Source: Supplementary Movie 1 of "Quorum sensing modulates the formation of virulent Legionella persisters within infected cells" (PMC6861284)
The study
The authors infect amoebae and macrophages with the bacterium Legionella pneumophila and use single-cell fluorescence methods to examine the growth rate and physiology of individual bacteria inside their host cells.

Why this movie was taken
It accompanies the basic description of bacterial growth in the natural host, the free-living amoeba Acanthamoeba castellanii, infected at a multiplicity of infection of 1. The bacteria constitutively make Timer, a stable fluorescent protein that matures slowly from green to red. Dividing bacteria dilute Timer before it turns red, so a high green/red ratio (green) reports division; a low ratio (red/orange, or yellow where both overlap) reports little or no division. Single panel: confocal time lapse, green and red Timer channels overlaid on bright field (grey), which shows the unlabelled amoebae. The printed clock gives time post infection, 10 h to 26 h over 17 frames (about 1 h apart, inferred). Scale bar 10 µm.

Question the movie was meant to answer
How does the Timer colour of individual bacteria inside amoebae behave over time, and is it the same for all of them?

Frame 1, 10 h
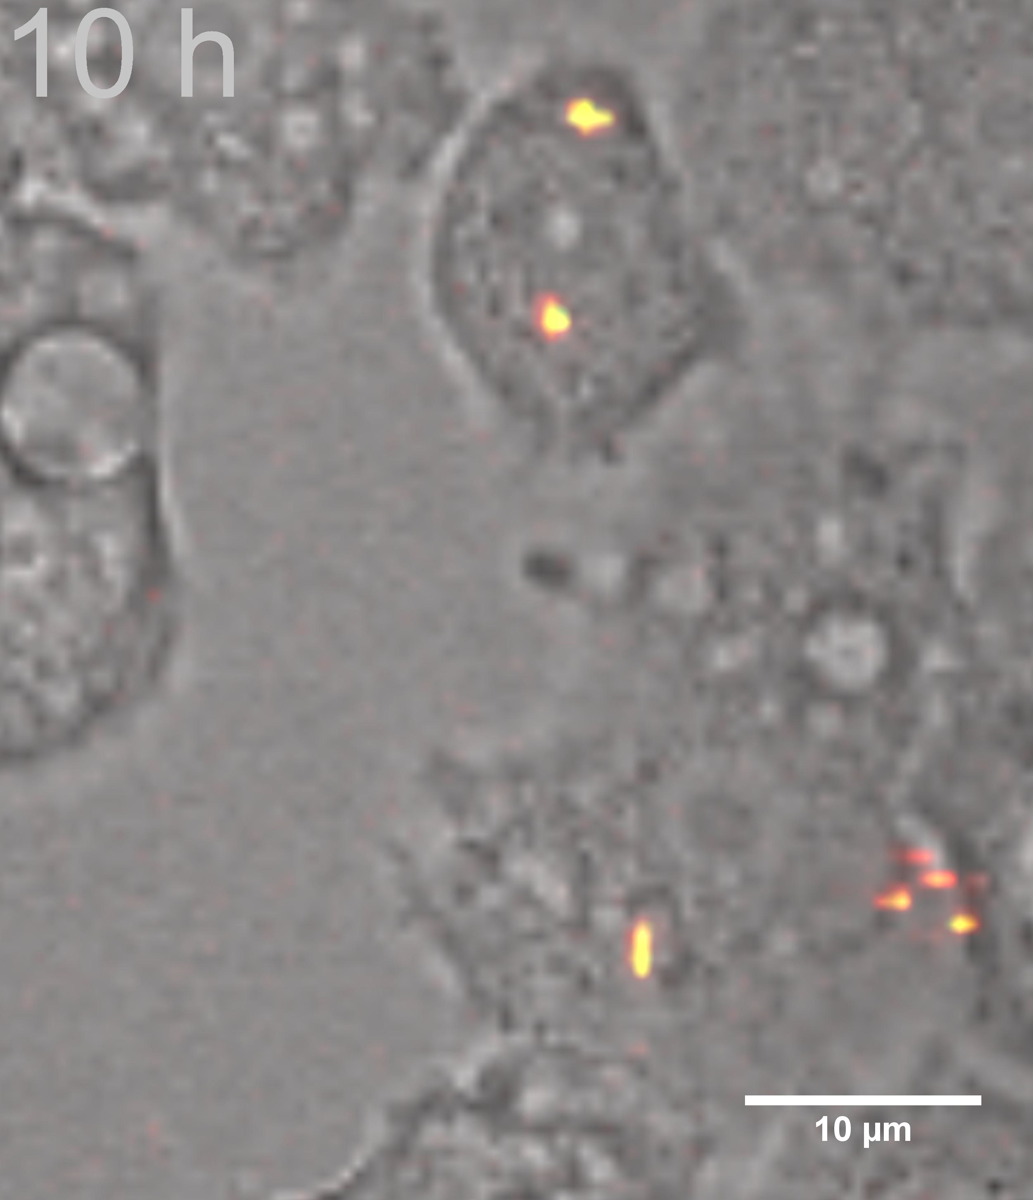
Acanthamoeba castellanii normally eats bacteria by phagocytosis and digests them in lysosomes. Legionella pneumophila is known to subvert this: its Dot/Icm secretion system injects effectors that divert the phagosome from lysosomes and recruit ER-derived membrane, building a Legionella-containing vacuole. There, non-growing transmissive bacteria can switch to a replicative state and later return to transmission as nutrients run down. Timer reads this out per cell: rapid division dilutes the protein before it matures, raising the ratio of young to mature form, whereas a non-dividing bacterium accumulates the mature form. The experiment asks whether all bacteria in a host population follow one growth course.

At 10 h the infection is still sparse. One ovoid amoeba holds two separate bacterial foci, a neighbour holds a single rod about 2–3 µm long, and a loose group of four or so lies near the edge of another cell; other amoebae show none, as a low multiplicity would predict. All the bacteria retain substantial mature Timer, and some in the loose group are dominated by it, so none yet shows the signature of sustained fast division. They are probably in lag or just starting to grow. The amoebae look intact, and their large clear vacuoles, probably contractile or digestive, contain no labelled bacteria.

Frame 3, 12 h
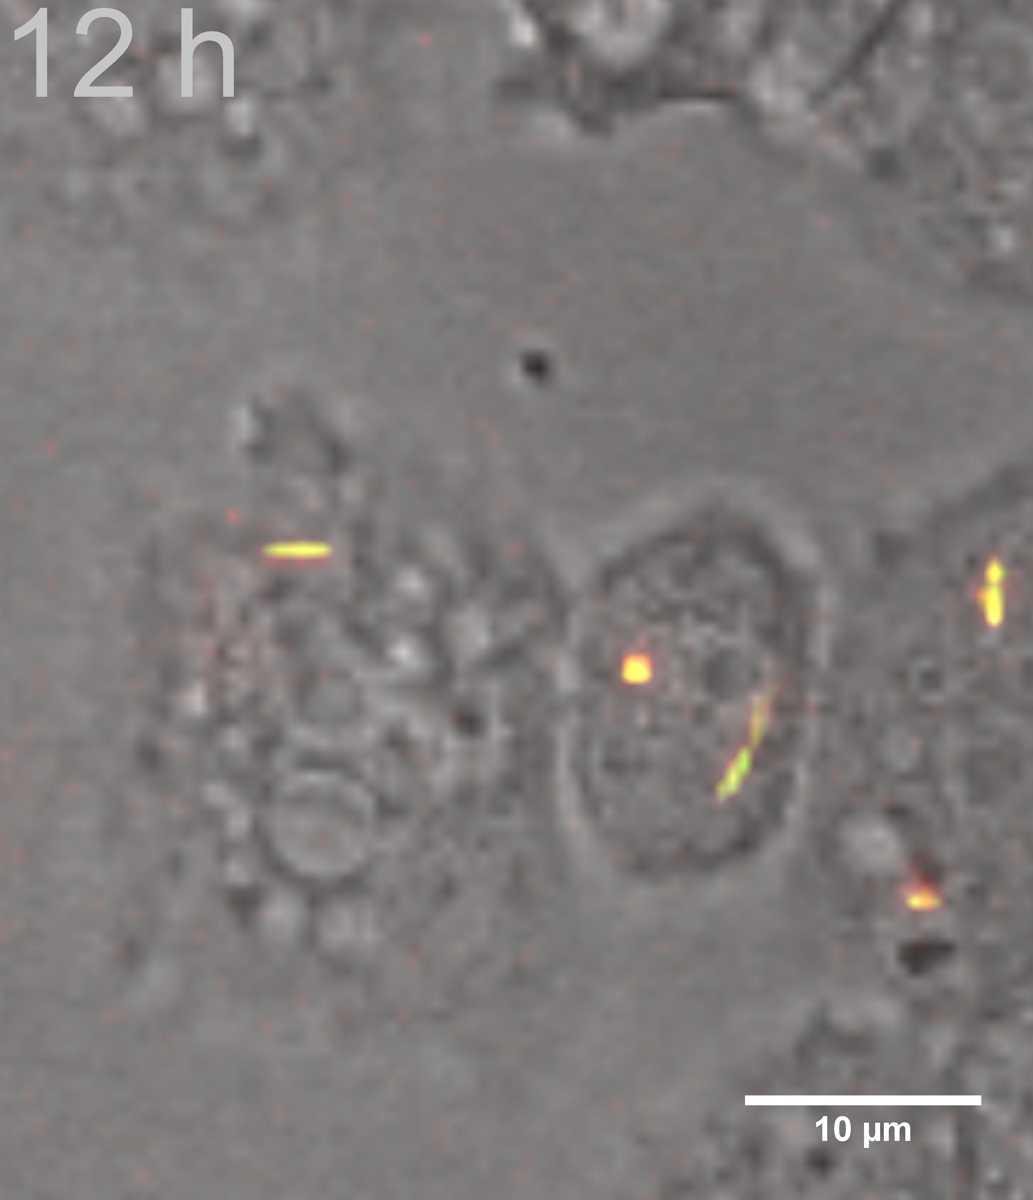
One bacterial lineage appears to have begun dividing while another in the same host lags. The ovoid amoeba still carries two separate foci, assuming it is the same cell, since amoebae crawl far between hourly frames. By 11 h one focus has lengthened and its mature Timer has fallen. By 12 h it is a line of bacteria about 5 µm long. The brighter half of the line has shifted furthest toward young Timer, whereas the thin, faint end still has relatively more of the mature form, so the daughters are not yet uniform. The chain is also fainter overall, as expected when growth dilutes a stable protein.

The compact focus keeps its mature Timer; it could be a rod seen end-on, so its Timer ratio says more than its size. Because both share one cytoplasm, host nutrition alone cannot easily explain the split. Probably their vacuoles matured differently, they entered at different times, or they left lag unequally.

A neighbouring amoeba holds two bacteria end to end, possibly just divided, but still rich in mature Timer. Others nearby also retain it.

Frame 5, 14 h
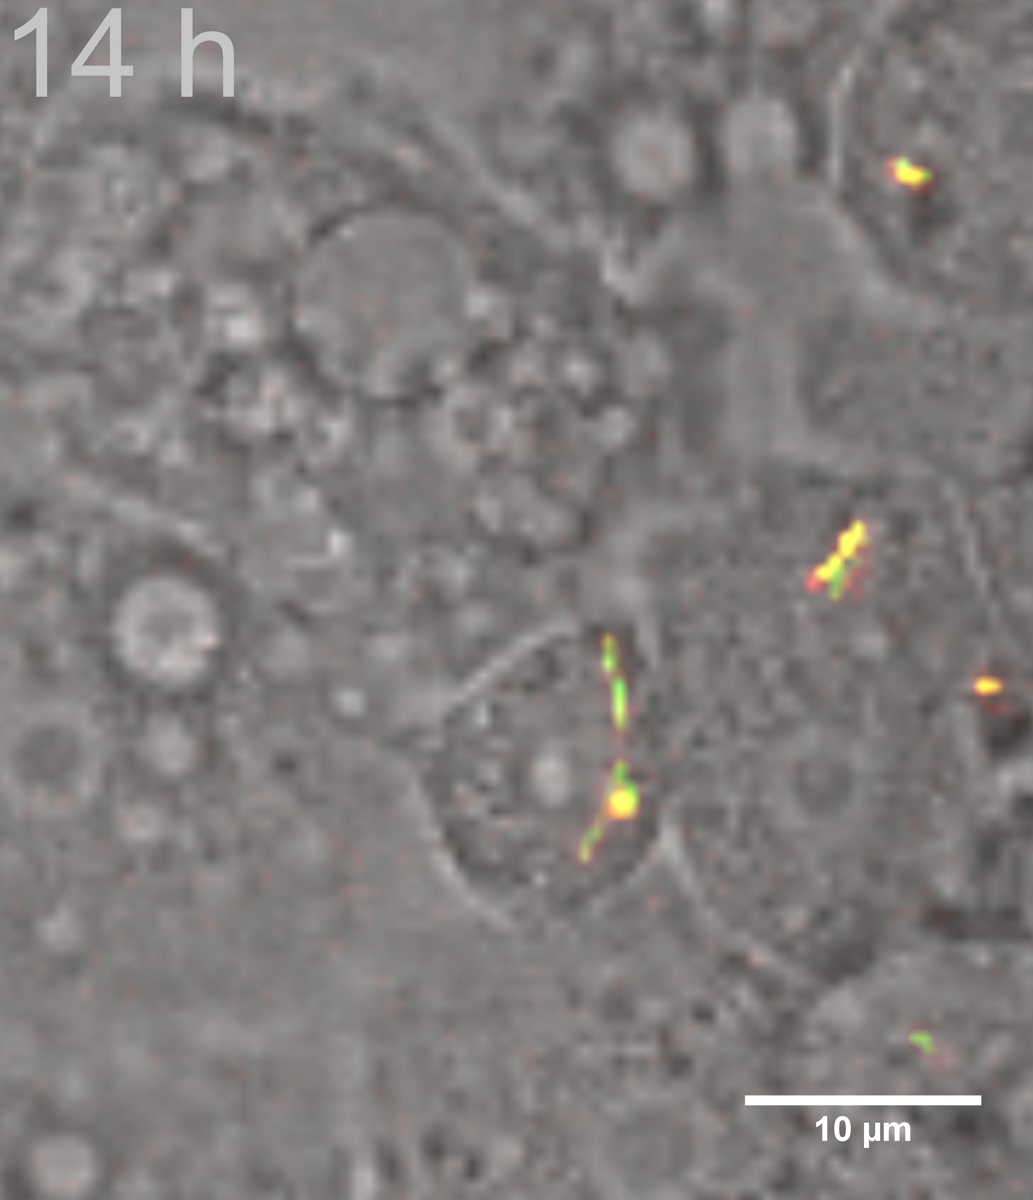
The fast lineage keeps dividing while its companion in the same amoeba does not visibly multiply. The line of bacteria now spans about 9 µm, up from about 5 µm, in several end-to-end segments low in mature Timer. That fits roughly one doubling in two hours, although bacteria moving through the focal plane make the count approximate. The daughters stay in file, probably held by a close-fitting vacuole.

The compact focus remains bright and rich in mature Timer, so it has probably diluted little. It now touches or overlaps the line, so they may share a vacuole or merely lie at different depths; separate vacuoles are therefore a less secure explanation for their divergence.

In the adjacent amoeba, the pair has become a cluster of perhaps three or four, suggesting a later start, though most retain mature Timer. The bacterium beside a dark inclusion still looks slow. The hosts show no lysis.

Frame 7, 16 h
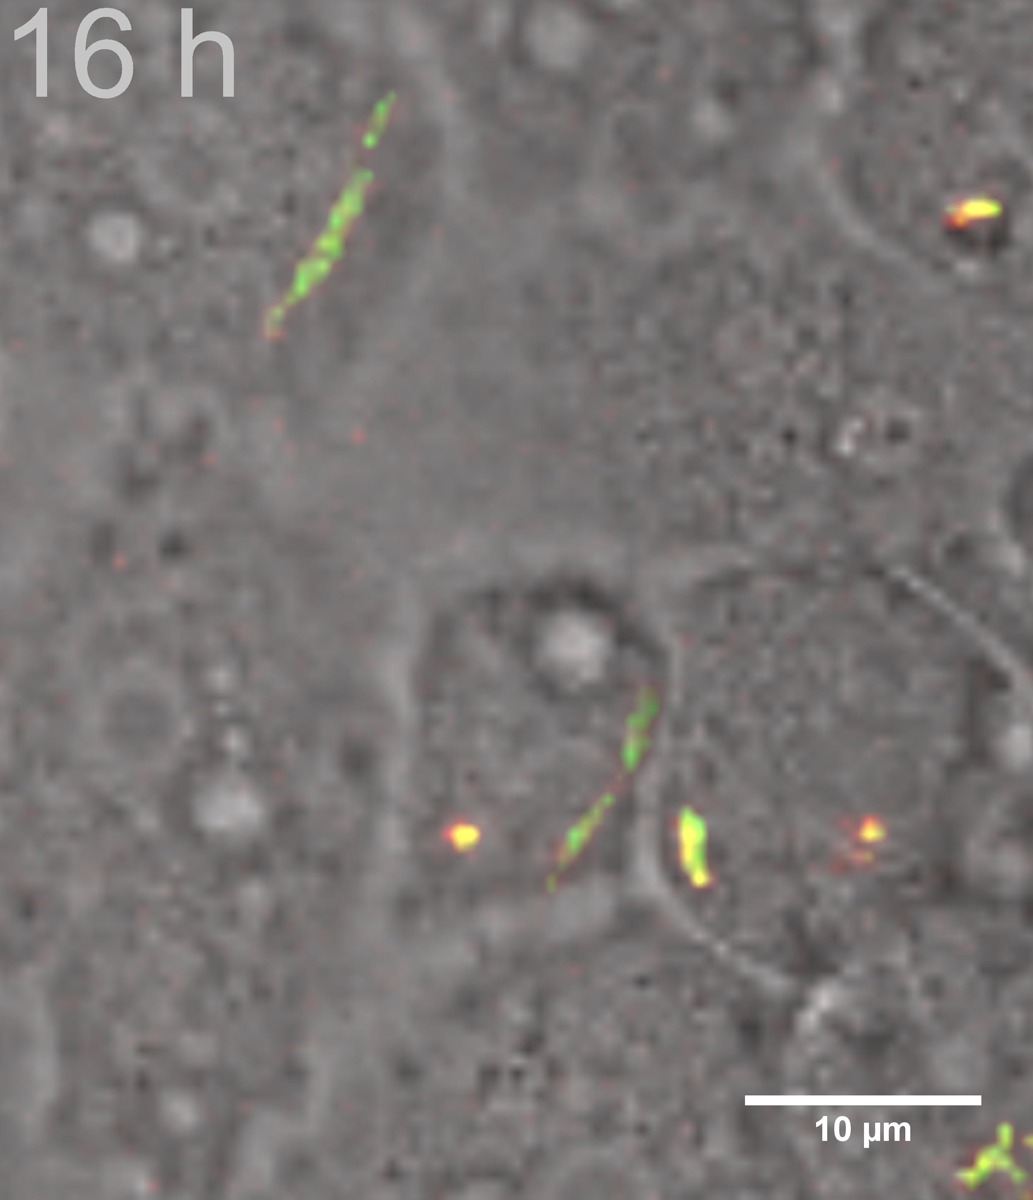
The two growth states in the ovoid amoeba persist and now sit apart. The compact focus still overlay the line at 15 h, but by 16 h it lies about 5 µm away. An overlap lasting two hourly frames could mean a brief association or repeated crossing at different depths; the clean separation makes separate vacuoles likelier again. The focus has not visibly multiplied and stays rich in mature Timer, so it has spent at least four hours barely growing beside a growing sibling in the same cytoplasm.

The line becomes steadily poorer in mature Timer, the sign of continuing dilution, but spans about 9 µm as before. Growth may have slowed, or daughters may lie outside this optical plane; the falling ratio favours the latter.

The adjacent amoeba now looks split too: one cluster is shifting toward young Timer, while a second focus about 7 µm away stays dominated by the mature form. A chain of about 11–12 µm in another amoeba was out of view an hour earlier, apart from a speck at the field's edge that may be its tip, so its host probably crawled into view. It shows that fast growth is not peculiar to one host.

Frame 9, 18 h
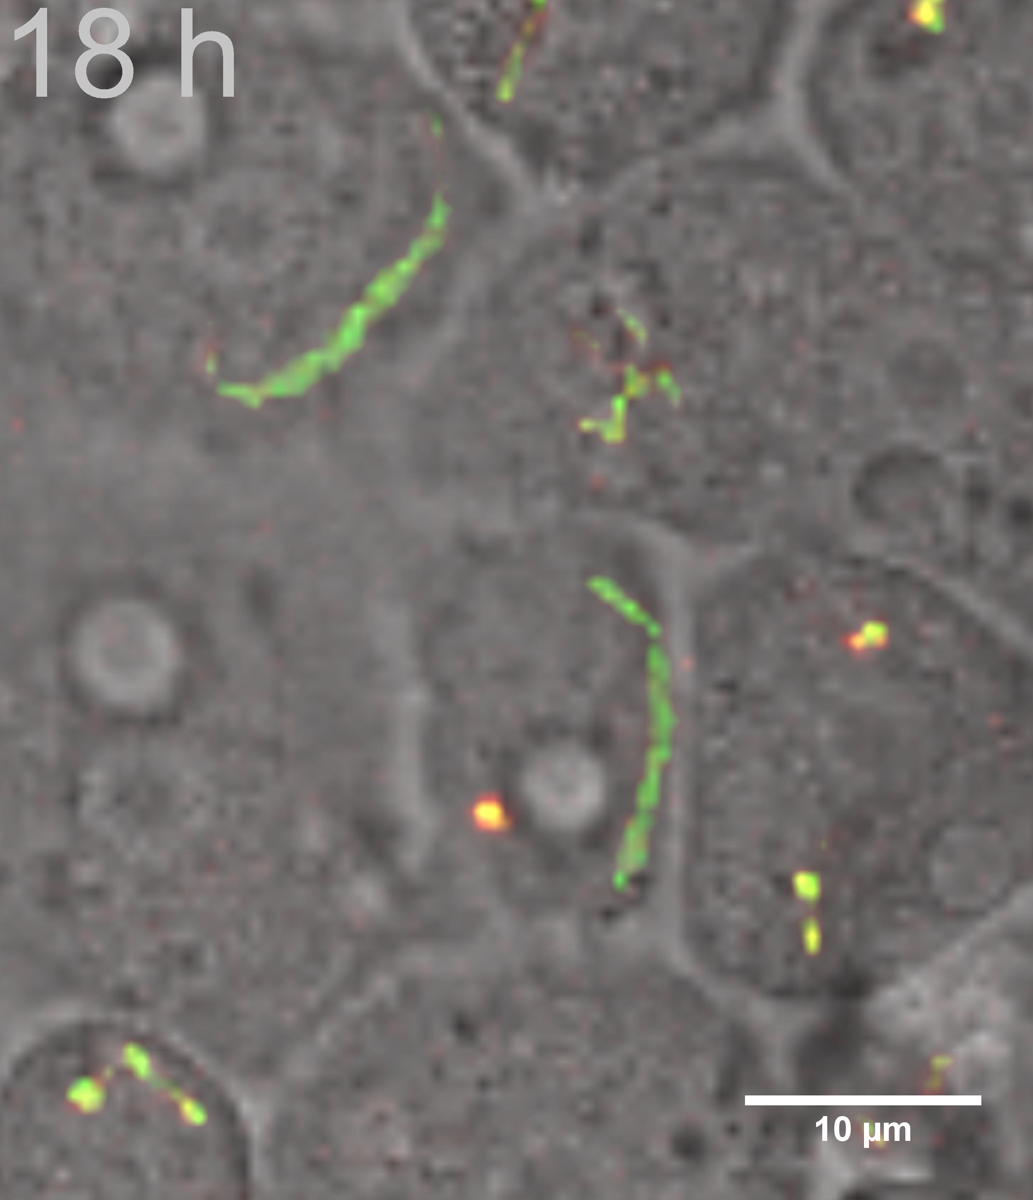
The fast lineage in the ovoid amoeba is still growing: its chain spans about 11 µm at 17 h and 15 µm at 18 h, up from 9 µm. Mature Timer is now low along nearly its whole length, so division has outpaced maturation throughout the lineage. Its visible area nearly triples in two hours, more than growth alone would readily give, which supports the idea that some daughters were out of focus at 16 h. The chain bends along the host's edge, suggesting that its vacuole deforms within the moving cytoplasm.

The compact focus in the same host remains rich in mature Timer without visibly multiplying, now for about six hours. At 17 h it lay over the rim of the host's clear vacuole, close to the chain, and by 18 h it had left both, so it is probably carried separately by the cytoplasm. Its persistence makes a short lag less likely, although growth arrest and loss of viability remain possible.

The other amoeba's long chain has thickened, probably as daughters pack side by side. The adjacent host stays mixed: two bacteria have intermediate Timer ratios, while a third focus keeps more of the mature form. Another amoeba now shows a loose cluster of thin bacteria well shifted toward young Timer, so growth is under way in at least three hosts. The hosts show no lysis.

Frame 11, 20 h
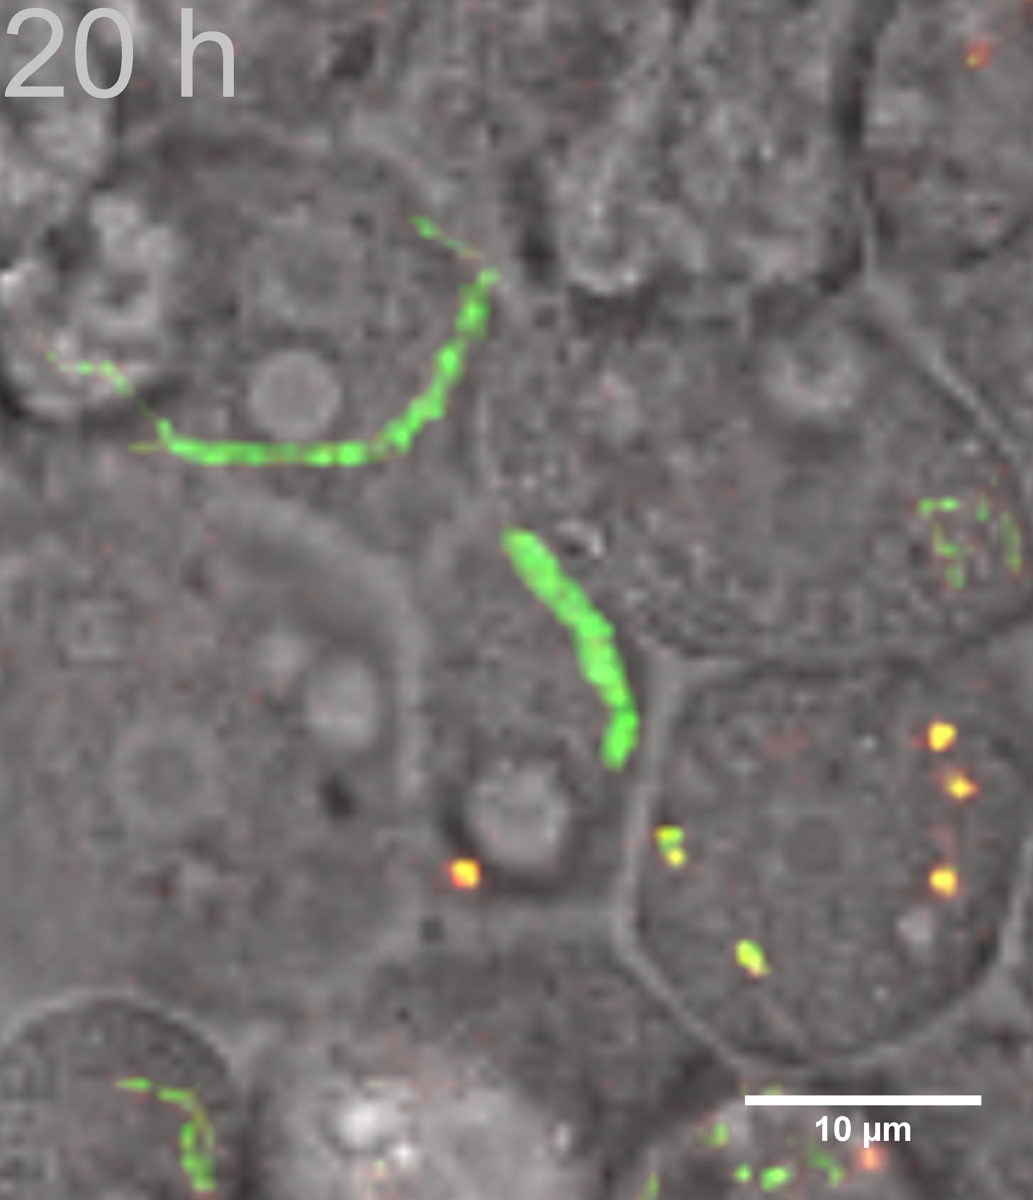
The fast lineage in the ovoid amoeba is probably still expanding, but now sideways: its line shortens from about 15 to 11 µm while roughly doubling in width, and brightens in young Timer. Daughters seem to be packing side by side, probably in a vacuole that stretches and folds; tilt through the focal plane could contribute. Mature Timer stays low, so dilution is keeping ahead of maturation.

The compact focus remains single and rich in mature Timer after about ten hours, though it travels past the host's vacuole and back. Such passive transport does not show that it is viable.

The upper amoeba's chain reaches about 18 µm, beaded by individual bacteria, and has lost more mature Timer. The adjacent host now shows about five scattered foci, two with intermediate ratios and three dominated by mature Timer. The latter more likely came into focus than arose by fast division, which would have diluted it. Hosts thus range from uniformly fast to mixed.

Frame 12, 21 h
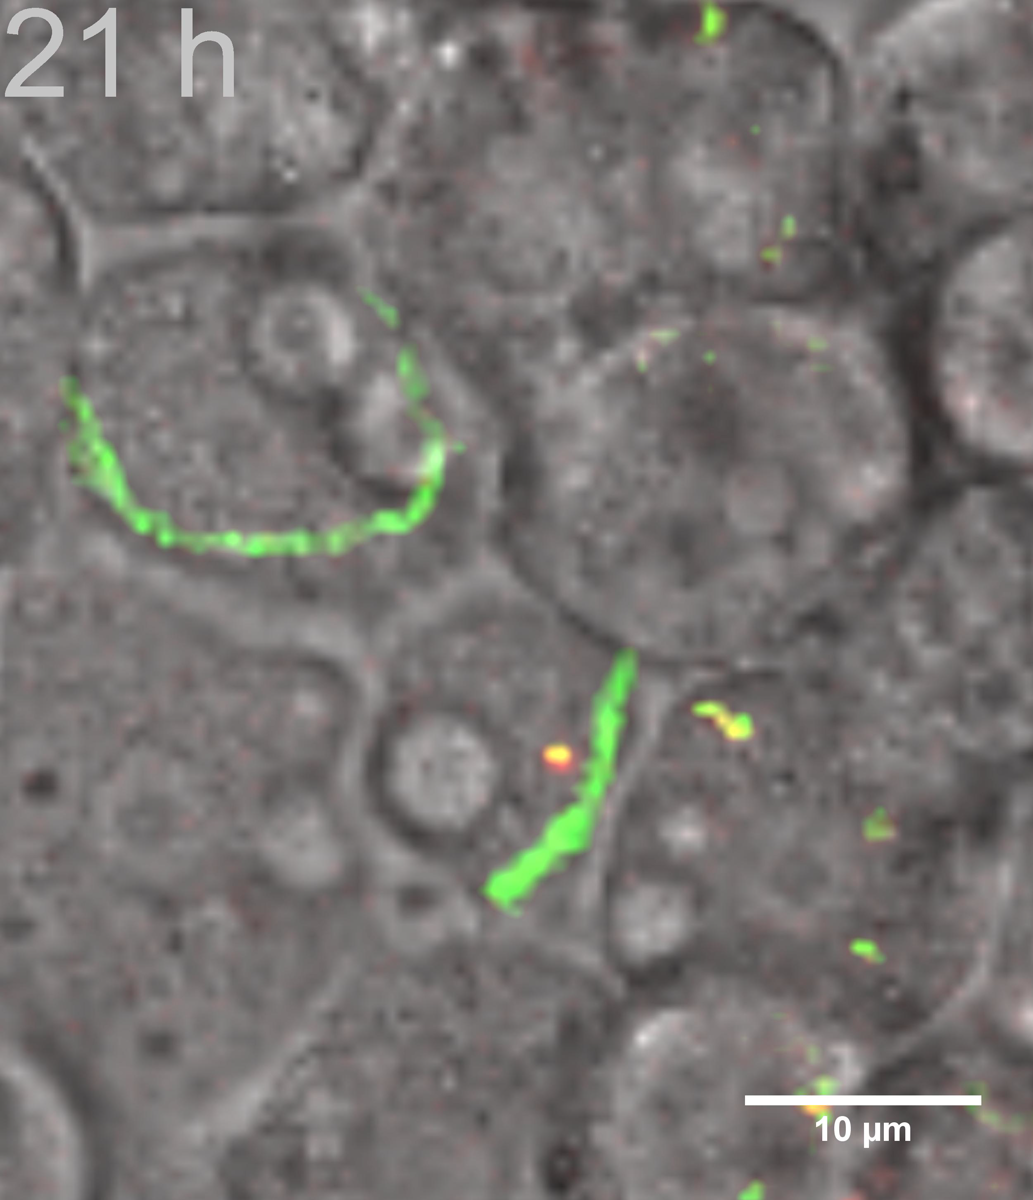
The fast lineages hold their growing state this hour, with no clear burst of expansion. In the ovoid amoeba the chain spans about 12 µm, against 11 µm before, and its projected area is almost unchanged; it remains several rods wide in places while mature Timer stays low. Dilution therefore still seems to outpace maturation, with no sign yet of the return to non-growth expected as nutrients run down. The upper amoeba's chain follows well over half the host's periphery, about 28–30 µm. Counting its thin ends, it was already about 27 µm at 20 h, so the earlier 18 µm covered only the bright part.

The host carries the compact focus to within about 2 µm of the dividing chain, yet the focus stays single and rich in mature Timer. Proximity to growing siblings has not visibly restarted it.

In the adjacent amoeba, the three mature-rich foci are no longer seen, and dimmer bacteria with younger Timer occupy that region. They probably left the optical plane, because diluting stable mature Timer that far would take several divisions.

